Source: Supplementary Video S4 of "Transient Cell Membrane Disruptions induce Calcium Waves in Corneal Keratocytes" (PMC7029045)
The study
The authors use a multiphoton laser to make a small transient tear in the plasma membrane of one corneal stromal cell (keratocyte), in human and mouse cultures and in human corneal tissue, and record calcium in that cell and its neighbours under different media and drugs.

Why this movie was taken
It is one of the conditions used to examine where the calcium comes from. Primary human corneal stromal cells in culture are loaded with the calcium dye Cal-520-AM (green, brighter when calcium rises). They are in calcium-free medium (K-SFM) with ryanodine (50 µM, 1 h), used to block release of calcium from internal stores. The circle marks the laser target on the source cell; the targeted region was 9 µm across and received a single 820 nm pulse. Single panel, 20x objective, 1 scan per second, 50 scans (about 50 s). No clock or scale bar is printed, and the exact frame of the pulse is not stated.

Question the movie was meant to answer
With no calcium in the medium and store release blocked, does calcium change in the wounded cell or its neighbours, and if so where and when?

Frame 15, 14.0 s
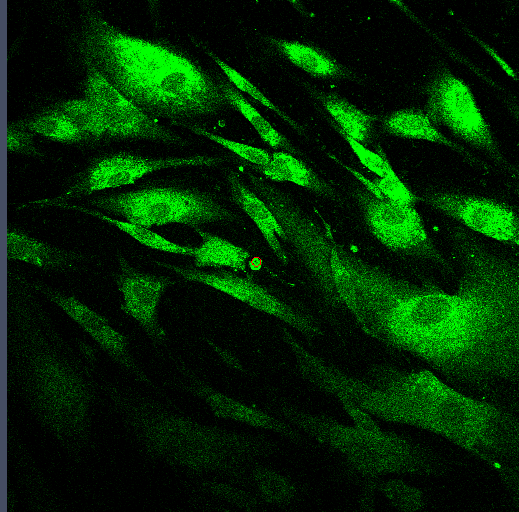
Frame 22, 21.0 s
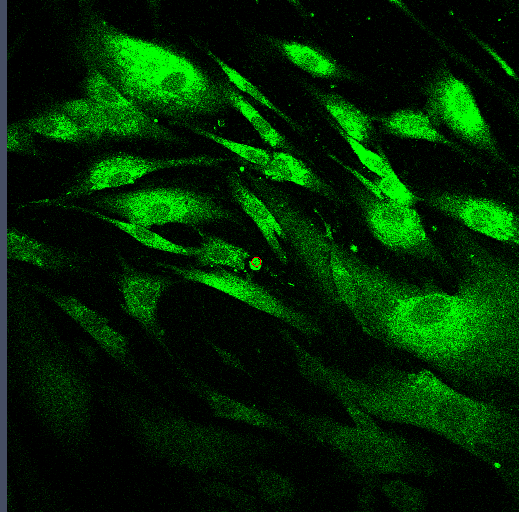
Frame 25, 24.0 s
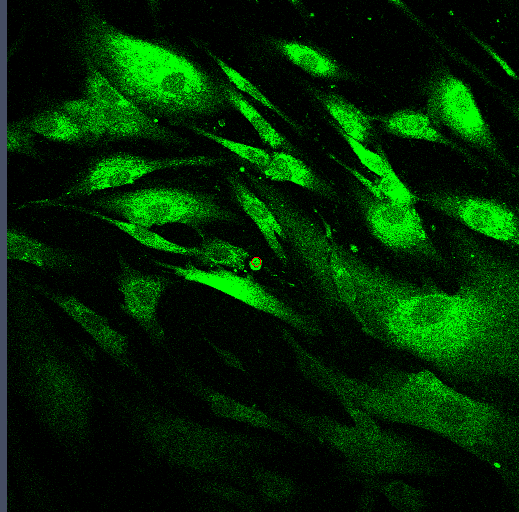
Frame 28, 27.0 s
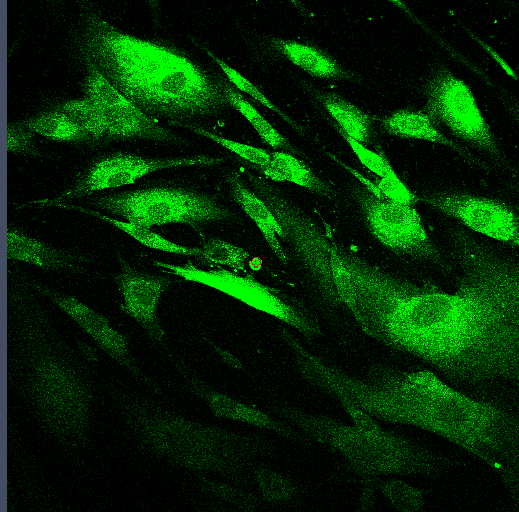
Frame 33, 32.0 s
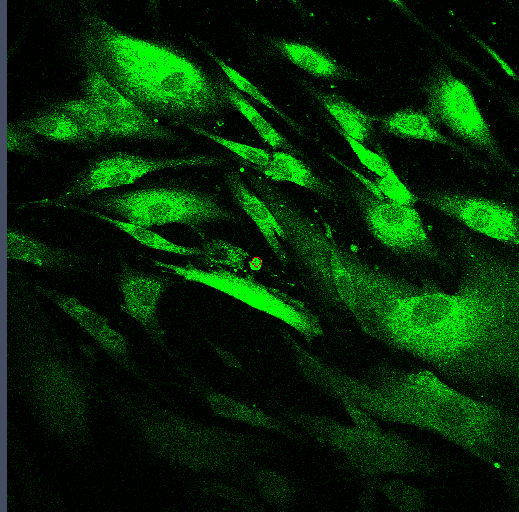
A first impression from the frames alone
A travelling calcium wave runs through one neighbour in calcium-free medium with ryanodine. Seen: after a slow ramp from about 18 s beside the source cell's nuclear half, the neighbour's Cal-520 signal saturates there by about 23 s. A front then runs both ways at about 9-10 µm/s (9 µm target as scale) and reaches the far tip at about 30-31 s. The far taper stays near its own baseline while the middle is saturated, so a uniform rise distorted by thickness does not explain it. Known: diffusion alone slows with distance, and ryanodine does not directly block IP3 receptors. Inference: regenerative IP3-receptor release is the likeliest engine, so ryanodine block is not the same as store block in these cells. The notes' single thapsigargin companion, with no neighbour response, agrees. The slow speed may reflect dye buffering or loss of ryanodine-receptor amplification.

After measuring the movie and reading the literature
Calcium wave crosses a neighbour despite ryanodine
About 20 seconds after one corneal cell is wounded, with no calcium added to the medium and ryanodine present, a wave of calcium starts in one neighbour where it lies beside the wounded cell and runs to both ends at roughly 8-10 micrometres per second; neighbours without ryanodine also fire late, and the paper's own counts show that thapsigargin, not ryanodine, nearly stops neighbours responding.

What cannot be settled here comes first: no IP3-receptor, PLC or P2Y inhibitor, no medium chelator and no check of the ryanodine block exists in these movies, so the engine of the wave is untested.

What is seen is clear, in one cell. A corneal stromal cell is wounded and its signal jumps at once. Its long neighbour changes little, then fires about 20 s later. A kymograph normalised segment by segment shows the signal starting where the neighbour lies beside the source body and moving both ways, with half-rise at the right tip at 29.8 s and at the left tip at 25.6 s. The front runs at 10-11 px/s, about 8-10 µm/s, without slowing. Dim, little-clipped flanks show the same delay. There is no drift or splice, unresponsive cells are flat, and the source fades while the neighbour brightens. One correction: a local ramp of 30-47% starts within seconds of the wound; 19-20 s is when it steepens.

A front of nearly constant speed points to regenerative release, and a diffusion simulation with buffered calcium is too slow. Three measurements are less kind: fixed-threshold timing does not separate linear from diffusive spread, the rise broadens again at the tip, and the upward spread in a drug-free S2 cell fits a quadratic better.

Ryanodine does not prevent this behaviour. In drug-free calcium-free medium (S2) two neighbours fire late, the farther first; one shows a two-way front, the other is unresolved. In mouse cells with ryanodine (S9) many respond, and the one cell I traced has a one-way front at 12.5 px/s. The human thapsigargin movie shows only the source. The paper supplies the numbers: 1.3 responders per wound in K-SFM, 0.76 with ryanodine, 0.10 with thapsigargin, none with BAPTA-AM, 29-30 wounds each. So 'ryanodine is not store block' can already be read from Fig 2b, and Fig 2a shows this neighbour lit. A later paper has the same contrast in corneal epithelium.

IP3 receptors as the engine remain inference. They fit thapsigargin sensitivity, apyrase sensitivity in human cells, microglial waves stopped by 2-APB or thapsigargin and PLC-dependent corneal endothelial waves. Published waves run 5-14 µm/s in eggs and 15-40 in other cells, so this one is slow but not strange; blaming ryanodine is not testable with one cell per condition.

Conclusion: a real within-cell calcium wave that the parts of the paper I read do not describe, of a familiar kind, whose drug message the paper already plots. The deciding test is an IP3-receptor or PLC inhibitor, with EGTA and caffeine controls.

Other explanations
1. Diffusion from one entry point, sharpened by a saturating dye. For: D=220 µm2/s with a 10% threshold arrives in about 4 s, so a strong, little-buffered source is not excluded by arrival time; fixed-threshold test neutral. Against: linear half-rise times, steepest rise partway out. 0.1.
2. Residual ryanodine-receptor release (incomplete block). For: no caffeine check; 0.76 vs 1.3 responders leaves room for a partial effect. Against: nothing decisive here. 0.15.
3. Trace extracellular calcium. For: no added chelator mentioned in the Methods read. Against: thapsigargin in the same medium nearly abolishes responses (0.10 per wound). As main engine 0.05.
4. Gap-junction passage of calcium or IP3 as trigger (compatible with the best reading). For: start beside the source body after a local ramp. Against: 18α-GA had no effect in human cultures (in DMEM); in S2 the farther cell fired first (half-rise about 12 s vs 25 s). As trigger 0.3.
5. Optical artefact: no drift, source fading, local normalisation. <0.02.
6. Spontaneous transient: other cells quiet; not formally excluded in one movie. 0.05.

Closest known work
Nearest: PMC7029045 (source, opened) - same movie, counts and areas, lit neighbour; no within-cell wave. 
PMC11023258 (opened, passages) - same experiment in corneal epithelium: human cells in calcium-free medium keep responder number with ryanodine (area falls), thapsigargin cuts it to 0.63; mouse 8.93 alone, 6.16 ryanodine, 0.23 thapsigargin. Same drug contrast, other cell type.
PMC5553643 (opened, passages) - BV-2 microglia: wave persists in calcium-free medium; separately stopped by 2-APB, thapsigargin, apyrase. Has the inhibitor test missing here (2-APB is not fully selective).
PMC6409003 (opened, passages) - bovine corneal endothelium: wound wave runs in calcium-free EGTA, depends on stores and PLC.
PMC4300085 (opened, passages) - waves run 5-14 µm/s in activating eggs, 15-40 µm/s in other cells; speed here is slow for a somatic cell.
Left as new: start site, pre-front ramp and speed inside a corneal stromal neighbour. PMC3667061, PMC12243451, PMC3848849: search hits only.

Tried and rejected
Simultaneous rise distorted by thickness or clipping: rejected by locally normalised kymograph and low-clipping flanks. Drift, splices, source glare: rejected. Ramp starting at 18 s: rejected. 'Slow speed reflects ryanodine': not supported. Drug-free S2 cell 12.6 px/s down and 25.8 px/s up; mouse ryanodine S9 cell 12.5 px/s; here 10-11 px/s; one cell each, 1 s frames. Fixed-threshold linear-versus-diffusive test: inconclusive.

